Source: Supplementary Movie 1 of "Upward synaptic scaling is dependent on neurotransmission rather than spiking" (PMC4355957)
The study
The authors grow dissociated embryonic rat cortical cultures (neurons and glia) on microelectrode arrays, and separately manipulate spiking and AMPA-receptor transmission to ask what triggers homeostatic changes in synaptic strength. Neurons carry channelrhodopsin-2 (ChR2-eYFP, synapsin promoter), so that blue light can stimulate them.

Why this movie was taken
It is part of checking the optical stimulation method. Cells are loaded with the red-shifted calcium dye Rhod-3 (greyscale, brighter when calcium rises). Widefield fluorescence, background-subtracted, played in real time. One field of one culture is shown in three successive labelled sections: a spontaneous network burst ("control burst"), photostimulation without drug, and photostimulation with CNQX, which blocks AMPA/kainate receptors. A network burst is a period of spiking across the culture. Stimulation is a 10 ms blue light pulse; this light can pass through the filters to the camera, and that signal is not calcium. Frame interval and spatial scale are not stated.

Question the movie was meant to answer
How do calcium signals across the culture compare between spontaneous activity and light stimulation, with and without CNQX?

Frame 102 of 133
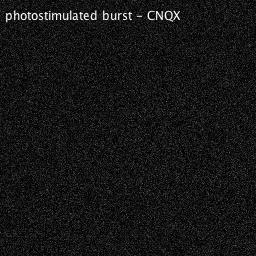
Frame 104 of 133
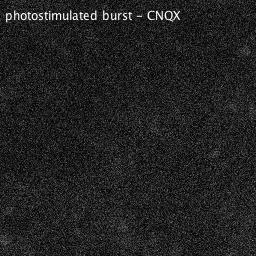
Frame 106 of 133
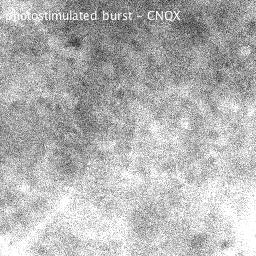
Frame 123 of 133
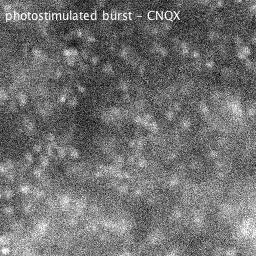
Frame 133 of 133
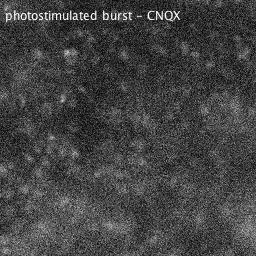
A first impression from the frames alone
Linear neurite-like streaks stand out late in both drug-free bursts but give way to rounded spots in CNQX. Frames: as both drug-free bursts fade (26–31, 76–80), a diagonal streak and several short streaks are among the clearest structures. In CNQX the diagonal streak is visible during the rise at 106, but at 121–133 the same places show mainly rounded spots and the streaks are weak or lost. The streak at 106 argues against a simple focus change between sections. Inference: the late calcium may move from dendrites or neurite bundles toward cell bodies when AMPA/kainate transmission is blocked, perhaps because synaptic depolarisation normally sustains calcium entry in dendrites. The notes record higher soma contrast but not this loss of streaks.

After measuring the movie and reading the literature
In CNQX most streaks persist among brighter spots
In one culture filmed once per condition, four of six line-shaped calcium features kept most or all of their contrast when AMPA receptors were blocked, while brighter round spots appeared around them and made the fading image look spotty.

Cultured cortical neurons fire in joint bursts, and calcium then rises in cell bodies and in the mesh of thin processes. The first reader saw line-like features late in two drug-free bursts and thought they gave way to round spots when AMPA/kainate receptors were blocked, with calcium leaving dendrites.

What cannot be tested here comes first: there is one burst per condition, in fixed order, with no washout, no static image for focus and no marker showing which spots are neurons.

The spottier look is real. At matched brightness, local contrast is about 45% higher in CNQX and blobs gain, but line structure is not reduced. On six fixed lines, after correcting a 1.6-pixel offset, three keep their contrast fully, one dips slightly and two weaken. The prominent diagonal is among the unchanged (1.19, 1.18, 1.19), although a bright oval patch now interrupts it. The vanished vertical streak is a row of three dots, still present but weaker, beside two spots that were flat or dark before. The horizontal streak does weaken in itself (1.42 to 1.22 over local dark tissue), which goes against pure crowding.

Of 116 late CNQX spots, 26 have no contrast at that pixel in either drug-free burst, and 14 survive a 3-pixel tolerance. They recur in held-out frames (24 of 27). Turnover between the drug-free bursts is much lower, but 5-11 of 90 light-only spots are lost in CNQX too. The tail of the fade is slower: haze takes 7.3 frames against 5.5-5.7, and shared spots do not finish falling before the movie ends. Their early fall is not slower.

My reading, at about 60%, is that spots hold calcium longer in this CNQX burst and a minority become newly visible, crowding streaks that mostly remain. That they are cell bodies driven by NMDA receptors is inference. The paper shows longer CNQX bursts, but with light the lengthening is modest or absent. Another study of rat cortical cultures assigns burst maintenance to NMDA receptors.

Focus is the strongest rival. Dark places and landmark edges agree at the rise, and blurring does not reproduce the change. Yet CNQX spots are slightly narrower, the landmark edge is sharper late, and the centre, where both lines change, could not be registered.

The other movie's drug-free burst is spotty too. The paper's ROIs, picked on spontaneous bursts, would miss any CNQX-only cell. This is a small lead; the dendritic-loss reading is not supported.

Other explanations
1. Focus or tissue shift between sections, about 25% as the main cause. For: 1.6 px lateral offset; rise-frame similarity to CNQX 0.72-0.74 against 0.84 between drug-free bursts; late edge gradient of the dark landmark 0.33-0.52 in CNQX against 0.22-0.26 (though brighter spots adjoin it); shared spots slightly narrower in CNQX (0.51 against 0.58-0.60 at 3-4 px); no reliable local registration in the centre, exactly where the two lines change. Against: no lateral drift inside the CNQX section (0.2 px); landmark gradient equal at the rise (0.214, 0.216, 0.212); 93% of drug-free dark places still dark at the CNQX rise; blurring the drug-free image does not reproduce CNQX (best r 0.65-0.69).

2. Lost dendritic calcium without AMPA/kainate input (first reader), about 10%. For: 2 of 6 lines weaken, one independently of its flanks; in the diagonal and vertical lines the fade slows less than in their flanks (120 to 60: diagonal 8 against 10 frames, vertical 7 against 10); upper-right streak relative to the whole field falls from 1.15-1.17 to 1.00. Against: diagonal relative to field rises (1.42-1.44 to 1.62); in the other four lines the streak fades 8-10 frames, as slowly as its flanks (7-10); four lines keep their contrast. No line is proven to be a dendrite.

3. Dye, bleaching or order effects, about 5%: untested; noise level is similar across sections.

4. Display limits: saturation reaches 41% at drug-free peaks, so peak frames are not compared; late frames have under 1%.

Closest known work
PMC4355957 (source, opened): CNQX lengthens bursts and NMDA receptors carry the late phase. Same preparation; no spatial comparison of streaks and spots.
PMC6742722 (nearest other paper, opened at passages): rat cortical cultures, AMPA receptors start and recruit bursts fast, NMDA receptors maintain them. Same receptor logic; MEA spikes only, NBQX, no calcium imaging.
PMC6338468 (opened at passages): haze rises before and decays faster than somata (median 2.32 against 4.35 s); striatal cholinergic neurons, GCaMP6s, no CNQX.
PMC5823956 (search result only): neuropil contamination of somatic signals.
What is left as new: 14-26 of 116 spots visible only in the CNQX burst of one field. My searches found no report of it, but they cover only titles and abstracts.

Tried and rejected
Eye comparison of late frames: misleads because spots set the contrast. An earlier count of 37 of 116 CNQX-only spots used the light-only burst alone and no position tolerance; narrowed to 26 (both bursts) and 14 (with 3 px tolerance). Spot selection bias: tested by split frames, 24 of 27 recur. Simple blur as the explanation: rejected, r at most 0.69. Local registration in the centre failed (r 0.27 at the search edge). Gaussian fits of the upper diagonal and saturated frame 65 were unusable. A late second hump (frame 23 in control, shoulder at 72 with light) was considered as a source of streak renewal but not tested.

